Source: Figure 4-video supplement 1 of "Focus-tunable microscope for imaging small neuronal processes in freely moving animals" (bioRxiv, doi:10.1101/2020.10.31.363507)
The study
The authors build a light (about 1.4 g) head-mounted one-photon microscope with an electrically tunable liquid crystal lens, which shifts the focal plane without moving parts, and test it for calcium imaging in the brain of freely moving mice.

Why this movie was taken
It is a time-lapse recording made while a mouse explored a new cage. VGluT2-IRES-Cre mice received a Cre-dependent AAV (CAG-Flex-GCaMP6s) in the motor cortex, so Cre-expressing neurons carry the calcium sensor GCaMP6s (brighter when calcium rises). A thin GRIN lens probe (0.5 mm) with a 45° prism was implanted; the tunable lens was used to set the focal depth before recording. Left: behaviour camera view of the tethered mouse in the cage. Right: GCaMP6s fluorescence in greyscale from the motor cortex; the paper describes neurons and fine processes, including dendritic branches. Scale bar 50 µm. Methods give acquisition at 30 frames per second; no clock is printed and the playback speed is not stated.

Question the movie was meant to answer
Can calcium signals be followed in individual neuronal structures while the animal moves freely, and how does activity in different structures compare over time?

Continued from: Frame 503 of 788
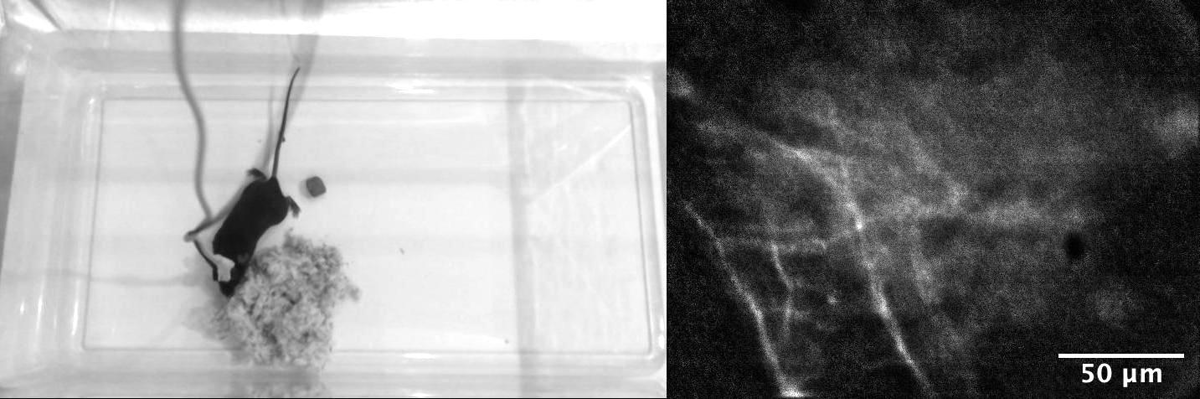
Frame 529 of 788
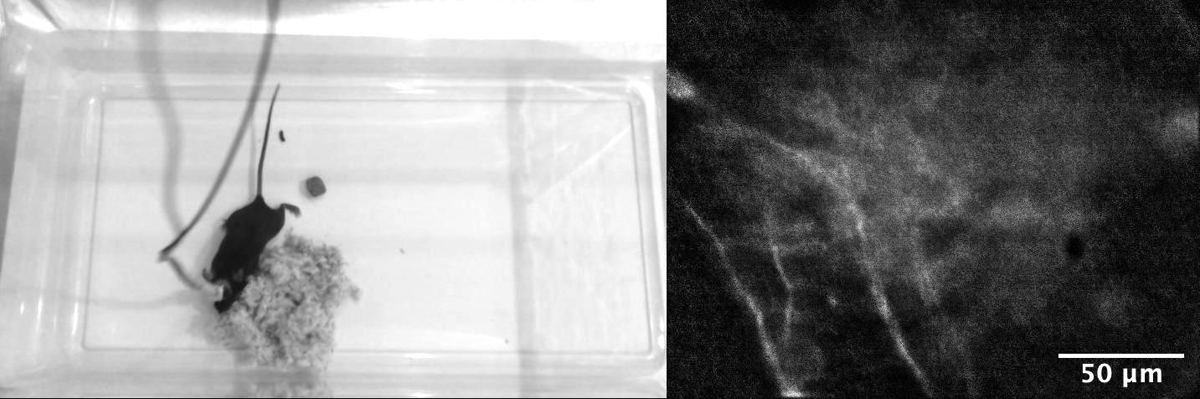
The upper-left process and the longer dendrite's bright spot are ending a calcium transient. GCaMP6s in both is strongest early, then falls until only a soft outline remains, while the inner stretch of the crossing process and the fine left-hand processes fade alongside them. This gradual, shared decline is what calcium clearance after a burst should look like, so their abrupt appearance was probably largely real activity and not only refocusing.

The mouse keeps its snout in the nest edge and moves its head back and forth there, yet these processes do not come and go with each swing, which also favours calcium. The steep, forked neurite and both long dendrites stay sharp in nearly the same places, so focus is largely held.

A faint rounded body about 15 µm across, probably a defocused soma, is visible beside the lower second dendrite and persists. The compact body at the upper-left margin behaves differently from the process that appeared with it: it climbs steeply at the start and then stays bright to the end. It may be a separate cell that is still firing, or a soma that clears its calcium more slowly than its dendrite.

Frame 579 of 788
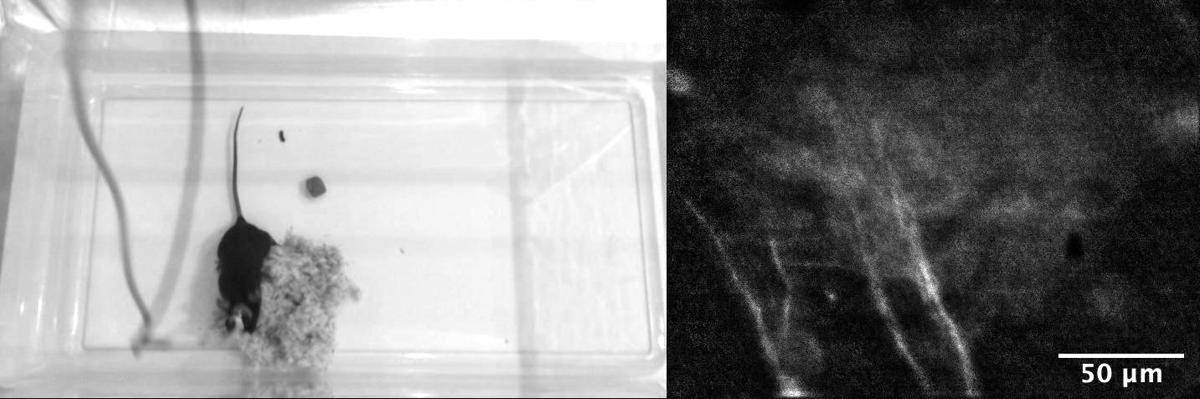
The longer dendrite's right-hand companion, parallel to it and called the third long dendrite from here on, is having a calcium transient. It was clear but dim in the early frames and has shown only faint segments since. GCaMP6s now rises stepwise along roughly 100 µm, peaks near mid-interval and is still strong at the end, as sustained spiking back-propagating along the dendrite would produce. Its neighbour meanwhile loses its bright spot and the upper-left process, so these adjacent dendrites probably belong to separately active neurons. This also supports the earlier suggestion of a bundle from more than one cell. Fine processes crossing between the long dendrites brighten with the new one but fade by the end, so they do not share its whole time course.

The rise begins as the mouse moves its snout clear of the nest and swings its head to its right. The whole network shifts by about 2 µm during this posture and then returns, but the dendrite stays bright after the head swings back and the body straightens. That favours calcium over head-linked refocusing, although a lasting focal shift could contribute. The left dendrite and forked neurite otherwise hold their places.

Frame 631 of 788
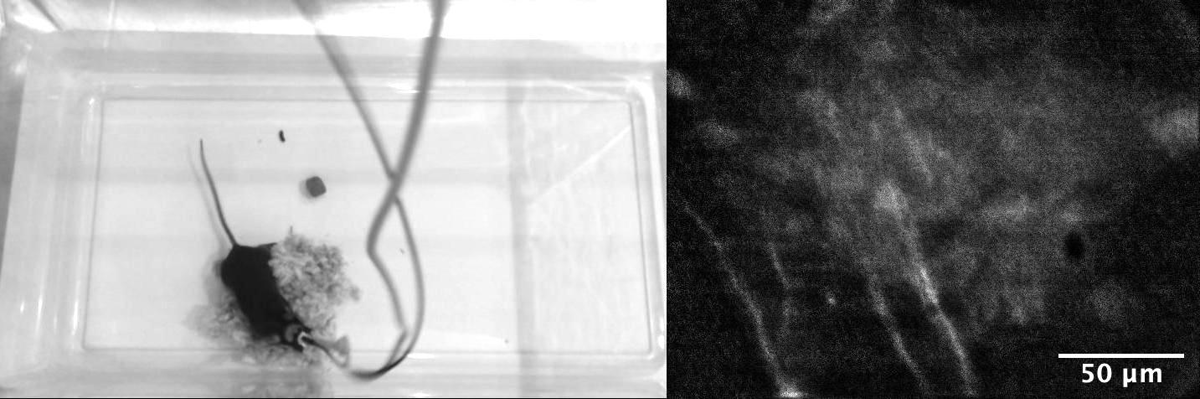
A second wave of calcium activity follows the third dendrite's transient. A compact structure near the upper-left margin jumps first, and a beaded oblique process above and to the right of the third dendrite brightens close behind it. A rounded body about 10 µm across then rises on the dendrite's upper course, peaking roughly two-thirds of the way through the interval, and fine, comb-like processes appear to the right, where they had also lit up with the first oblique event. All have weakened by the end, as expected when calcium is cleared after a burst.

The body occupies the same place as the rounded soma of the network event, so the same cell is probably active again, now in different company. It peaks well after the third dendrite did, so it is unlikely to be that dendrite's soma. The third dendrite loses GCaMP6s mainly in its upper part, while its lower segment stays bright.

The mouse swings its head left, right and left again at the nest edge. The body brightens around the right swing and fades during the return left, which could fit movement-related firing. Both left-hand dendrites stay in place, but the forked neurite and defocused soma fade, so focus may also have drifted.

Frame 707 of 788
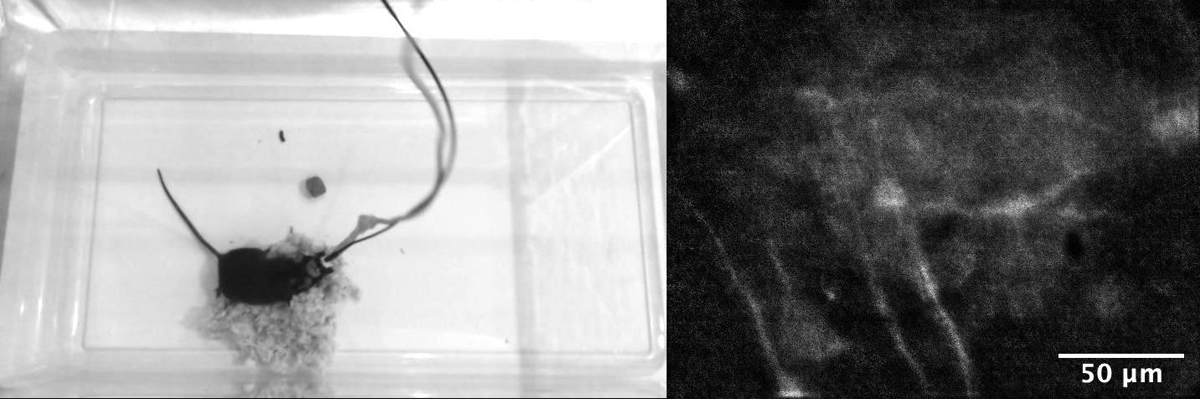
The crossing process is active again, this time twice. GCaMP6s first rises along it and falls back almost to its starting level. It surges again at the end, with its obliquely rising branch and the finer process above, so this group has now been co-recruited in four transients, favouring one neuron or a strong shared input. The rounded soma on the third dendrite's course goes on fading, with only a small bump during the first transient, and then brightens strongly with the second. A loosely shared input is therefore likelier than its being the crossing process's soma.

Shortly before the surge, a roughly triangular body over 20 µm across appears quickly below the forked neurite, probably the earlier defocused soma; its shape suggests a pyramidal cell. It dims slightly afterwards, while the third dendrite's lower segment stays bright.

The first rise comes as the mouse reaches along the wall. The triangular soma appears during its leftward swing across the nest, whereas the crossing surge starts just after the swing, with the head nearly still. That hints at turn-related input, although the swing may also have refocused the soma.

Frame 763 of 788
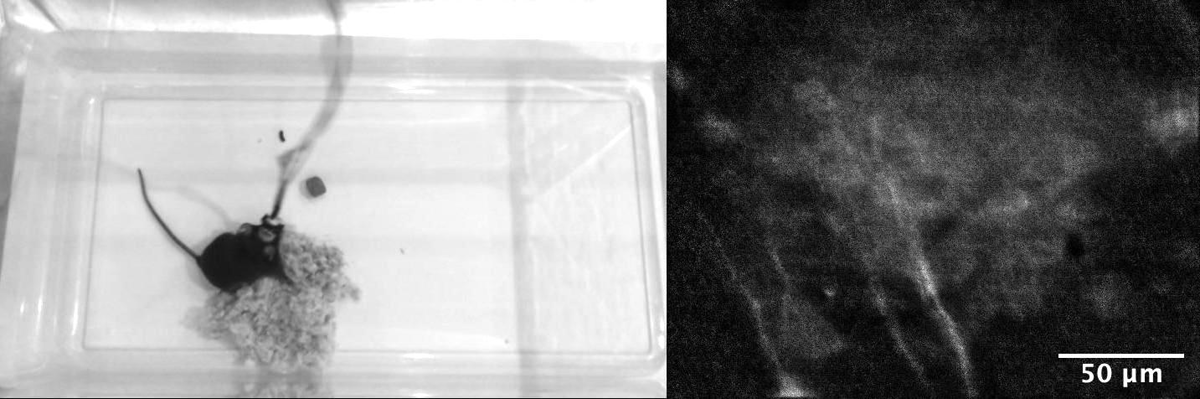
The crossing process is ending its fourth calcium transient. GCaMP6s stays clear along it for about half the interval, then fades with its oblique branch and the finer process above. The decline continues through left and right head swings, so clearance after a burst explains it better than refocusing. The rounded soma on the third dendrite's course loses most of its signal sooner and then has a small second rise of its own after mid-interval, while the crossing process keeps fading. This again suggests shared input rather than one cell.

A compact structure near the upper-left margin brightens abruptly around mid-interval, then decays over about a second. It is the one that opened the previous beaded-neurite wave, and probably a separate cell's burst, as the crossing process shows no matching rise.

The third dendrite's lower segment stays bright, and its thin upper course is clear at the end. The triangular soma and forked neurite weaken together, then partly return as the mouse pulls back and turns left. A left swing accompanied the soma's earlier appearance too, so they may be one turn-responsive cell, but a posture-linked focal shift is equally plausible.

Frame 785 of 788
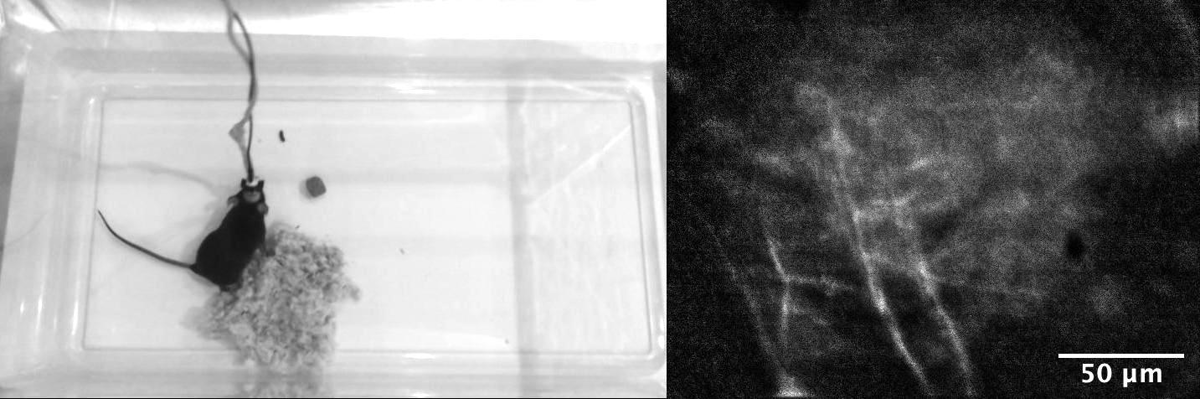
A new calcium wave recruits neighbouring processes in sequence. Short oblique neurites around the upper courses of the longer and third dendrites brighten first and are strongest near mid-interval. A compact spot high on the longer dendrite follows, then GCaMP6s climbs along that dendrite's length, more than doubling and becoming clearest as the oblique neurites fade. A fine process crossing from the fork to the longer dendrite rises with it, along the course of the left lateral branch that joined this dendrite in the network event. The arbor of that event is therefore probably being recruited again. The order suggests staggered bursts in several cells sharing input, with calcium entering through voltage-gated channels as spikes spread into dendrites. The third dendrite's lower segment, already bright, shows no matching surge.

The forked neurite also strengthens, while the triangular soma below dims almost to nothing. Their opposite courses weaken the earlier idea that they are one turn-responsive cell.

The oblique neurites rise while the mouse makes only small head movements, before it stretches left, away from the nest. The stretch therefore did not start the wave, though a focal shift during it could sharpen the longer dendrite and fork while hiding the soma.

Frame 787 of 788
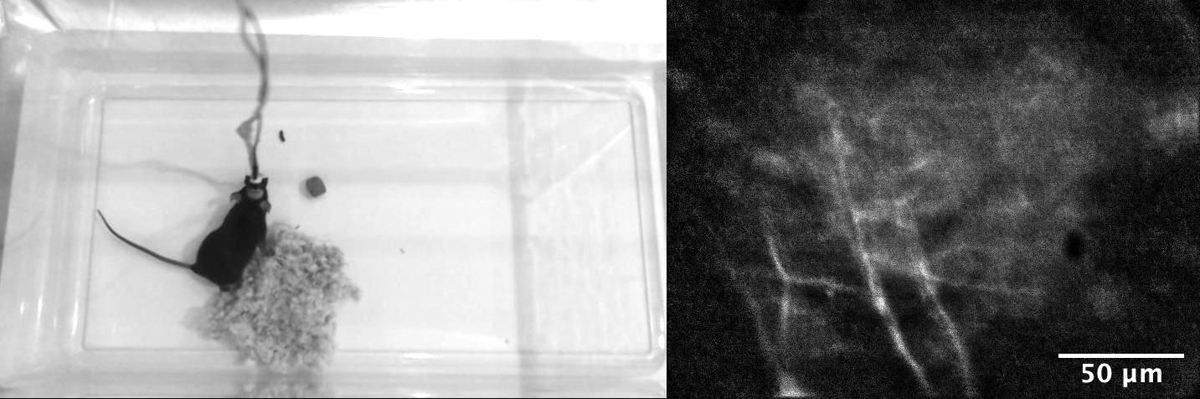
The wave is still building as the movie ends, and a thin neurite now stands out more continuously for about 100 µm, from the forked neurite across the longer and third dendrites. It follows the lateral branches that filled on both sides of the longer dendrite in the network event, and it lies below the crossing process that had its own repeated transients. Its GCaMP6s signal has climbed steadily with the longer dendrite over the preceding frames rather than appearing at once, so a fresh burst in that arbor is the likeliest cause. Its apparent continuity with the fork may be overlap rather than one cell.

The second long dendrite shows no clear change over these two frames, the third dendrite's lower segment stays bright, and all keep their places while the mouse only moves its head slightly, so nothing here requires a focal shift, though a small one cannot be excluded. Over the whole movie, repeated, staggered transients show that individual processes can be followed during free movement and are often active separately, although their links to particular movements remain unproven.

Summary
Glutamatergic motor cortex neurons fire bursts that admit calcium through voltage-gated channels; GCaMP6s brightens, then dims as calcium is cleared. If all frames play at 30 per second, the movie lasts about 26 s. Most transients then half-rise in 0.1–0.3 s and halve in 0.3–0.9 s, which suits GCaMP6s.

The first fluorescence image is out of sequence: it closely matches frame 787 and not frame 3, although the mouse's posture is continuous. Activity should be counted from frame 3.

- Frames 3–203: a rounded body, a crossing process, a pair of oblique processes and a second, separate body have staggered transients.
- Frames 203–263: a spot on the longer dendrite, its arbor, a probable soma and the second long dendrite are recruited, then diverge.
- Frames 263–463: side branches fade while the longer dendrite's trunk declines very slowly. The oblique pair (303), the soma (329), the crossing process (371) and the spot (413) repeat their transients.
- Frames 463–579: the second dendrite and the oblique pair brighten, then an upper-left process and body, then the third dendrite, which is the longer dendrite's dim companion of frames 3–203.
- Frames 579–788: the soma, the crossing process (twice) and a triangular soma take turns. At the end the longer dendrite's arbor is recruited again.

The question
Largely yes for following, partly for cause. The longer dendrite keeps nearly the same place in frames 3, 243, 401, 579 and 787 while the mouse walks, turns and nests; the field moves only about 2 µm. Activity differs between neighbours: the network event recruits many processes (243), but the trunk outlasts its branches (401), and the third dendrite strengthens as its neighbour weakens (579). Smooth decays that continue through head swings, and the same structures returning with the same kinetics, support real calcium signals. Some very fast losses at 497–503 may be focal. Without a calcium-independent channel or cell tracing, activity cannot be fully separated from focus, nor processes assigned to neurons.

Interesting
1. The crossing process, its oblique branch and a finer process brighten together in four transients (about 35, 371, 653 and 709), and the oblique pair in three (125, 303, 475). In layer 5 cells of visual cortex, sibling tuft branches are almost always active together [PMC6974354], so each group could be one neuron; a strong shared input would look similar. Confidence in the pairing is high, in its cause lower. Sparse labelling with reconstruction would test it.

2. The rounded soma is active with different partners: the network event (241), a hazy patch (329), the beaded process and comb-like neurites (613) and the crossing process (709). It may join several ensembles, or overlapping cells may share that spot; confidence is moderate. Two-photon imaging through the same depth would tell.

3. The trunk takes about 5 s to halve its signal after the network event, against under 1 s for most structures, and without new peaks. It was dim before, so this is not a resting signal. Tapering firing, slow clearance from a large calcium load or near-saturated sensor are possible; confidence is high that the difference is real. Somatic recording during trunk imaging would separate these.

